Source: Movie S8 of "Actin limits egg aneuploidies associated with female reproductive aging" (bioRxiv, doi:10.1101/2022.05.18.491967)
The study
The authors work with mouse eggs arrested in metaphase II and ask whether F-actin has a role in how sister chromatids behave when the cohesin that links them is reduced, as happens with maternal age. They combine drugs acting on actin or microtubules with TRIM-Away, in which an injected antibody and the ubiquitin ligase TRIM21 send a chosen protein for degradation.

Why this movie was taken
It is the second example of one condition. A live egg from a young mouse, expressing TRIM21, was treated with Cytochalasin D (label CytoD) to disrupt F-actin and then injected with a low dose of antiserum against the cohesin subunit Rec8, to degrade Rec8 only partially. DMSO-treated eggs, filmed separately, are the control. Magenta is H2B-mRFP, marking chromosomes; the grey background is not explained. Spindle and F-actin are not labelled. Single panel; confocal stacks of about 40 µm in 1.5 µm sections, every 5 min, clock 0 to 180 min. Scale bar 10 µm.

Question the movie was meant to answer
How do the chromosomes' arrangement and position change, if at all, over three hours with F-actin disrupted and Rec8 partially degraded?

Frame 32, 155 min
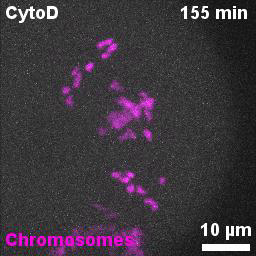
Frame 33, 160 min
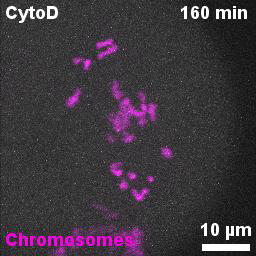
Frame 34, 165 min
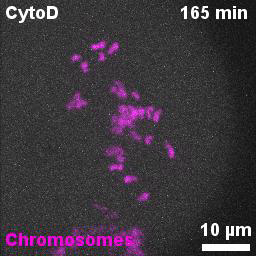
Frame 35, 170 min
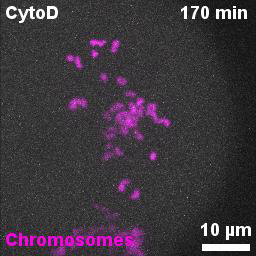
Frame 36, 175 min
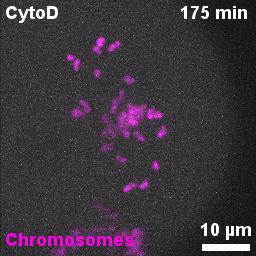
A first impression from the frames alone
The polar-body-facing group largely empties within about 10 min while the opposite group stays populated. Seen: at 160 min roughly six bodies lie beyond about 10 µm from the core on the polar-body side. At 165 min they are strung along the axis, and by 170-175 min only about two or three remain there. Faint masses meanwhile appear between them and the core, and the outermost limit retreats by roughly 2-3 µm from its 155 min position. About six bodies stay at the opposite pole. The notes describe single returns but not a one-sided net return. Inference: several chromatids may have recongressed together because that pole or its microtubules weakened or shifted. Loss to greater depth or merging of bodies is also possible.

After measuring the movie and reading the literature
Loose chromosome halves leave one spindle end together
In one mouse egg with weakened chromosome glue and disrupted actin, the loose chromosome halves near one end of the division spindle fell by about half within ten minutes as several moved toward the middle, while the other end showed no matching loss.

What cannot be tested comes first: this is a flat movie without labelled microtubules, so neither depth, chromatid identity nor the state of the pole can be read from it. The finding is one event in one egg; none of five other movies shows a return of the same size.

With cohesin partly removed, sister chromatids come apart and single chromatids travel to the poles. By 155 min each pole of this Cytochalasin D egg held about six bodies' worth of H2B signal. The first reader saw the pole facing the presumed polar body nearly empty while the other did not.

The pixels largely agree. Signal beyond 10 um on that side falls from 21.3 to 8.0% between 160 and 170 min, against 17.9 to 19.2% opposite. Across 54 settings that side loses 47-74%, the other changes by -16 to +33%. Halved fits better than emptied, since 2-3 bodies stay and some re-extend by 180 min. The limit retreats 3-6 um, more than reported.

Signal then fills the zone 5-9 um from the core and next the core itself, which gains 16.1k of the 28.8k units lost. Frames show bodies strung between pole and core. That is return to the equator. But the travelling bodies and nearby core dim, and by 175 min the fall in total signal equals 55% of the pole's loss. A deeper or bent half-spindle may therefore exaggerate it. A rigid tilt is unlikely, as the opposite side lengthens.

Other results also speak against a clean story. The opposite pole dipped too just before, from 23.7 to 19.9% between 155 and 165 min at an 8 um cut. At a 10 um cut the same side had already lost 48% at 95-105 min, though only 25% at 8 um. Using this egg's other windows as a rough null, chance coincidence is about 0.001-0.005, but the window was chosen after viewing.

Return itself is known. The authors plot 31% realignment in Cytochalasin D and 62% in DMSO and later mention cycling between sides; single chromatids oscillating between poles are described in PMC11442388. Figs 2c and 4a stop at 150 min, and scatter volumes cannot show sides.

Three other movies show smaller one-sided falls, one of them without Cytochalasin D; two DMSO movies have too few free bodies to test. So a link to F-actin, and the suggested weakening of one pole, remain untested. What is left as new is a single group-scale, one-sided return.

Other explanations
(1) Depth, bending or tilt as main cause, about 0.2. For: transit bodies dim (57.6, 48.6, 48.1 mean at 165-175 min, pole bodies about 64-68), left core dims 71 to 54 while right does not, total down 13.0k by 175 min. Against: core zone gains 16.1k at 170; a rigid tilt should shorten both sides but the opposite limit goes 15.9 to 18.1 um.
(2) Independent returns coinciding (a version of the best explanation), about 0.35: improbable under the rough null but one post-hoc event.
(3) Transient change at one pole or half-spindle (also a version), about 0.2: fits the one-sidedness and the earlier fall on the same side at 95-110 min at a 10 um cut; no direct evidence. Two or three bodies stay and some move out again, which speaks against lasting pole loss.
(4) Merging at the pole, below 0.05: summed signal, not only count, more than halves.
(5) Drift, bleaching, threshold or display, below 0.05.
Numbers for (2) and (3) are parts of the 0.7, the remainder undecided.

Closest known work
Nearest: PMC9858517 (opened, passages), the published version: return of single chromatids and cycling between sides in CytoD. Left as new: several bodies leaving one pole in one 10 min window with no matching loss at the other, seen once.
PMC11442388 (opened, passages): single chromatids at metaphase II in mouse oocytes oscillate between poles or stay in the plate; outer-kinetochore Aurora B/C proposed to drive realignment. Same motion; differs in no Rec8 TRIM-Away or CytoD, and no group return in the passages read.
PMC6680117 (opened, passages): 3D tracks in meiosis II; chromosomes go to poles and return in prometaphase II. Differs: paired chromatids, intact cohesin.
PMC12618256 (opened, passages): REC8 degron eggs, also with CytoD; chromatid number and scatter volume only in passages read.
PMC8013787 (opened, passages): Rec8 cleavage; not this motion.
PMC3149067 (search result only): chromatid scattering after long mitotic arrest.

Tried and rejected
Rejected: merging at the pole; whole-frame drift or bleaching; rigid tilt. Not claimed: two repeated surges on one side, because the 95-110 min fall is 48% at a 10 um cut but 25% at 8 um, and the event itself is robust to the cut. Withdrawn from my first draft: that most of the lost signal stays in the projection (true at 170 min, not at 175) and that the opposite side never falls. Assumed 3-10% return rates were replaced by rates from this egg, still rough. Phase-correlation drift test was noisy, edge estimate coarse. Local peaks undercount touching bodies, so summed intensity was preferred. S9 after 130 min left out because the core splits. Body-by-body tracking was not attempted since identities cross between 5-min frames. The bottom magenta as polar body is inferred, not labelled.

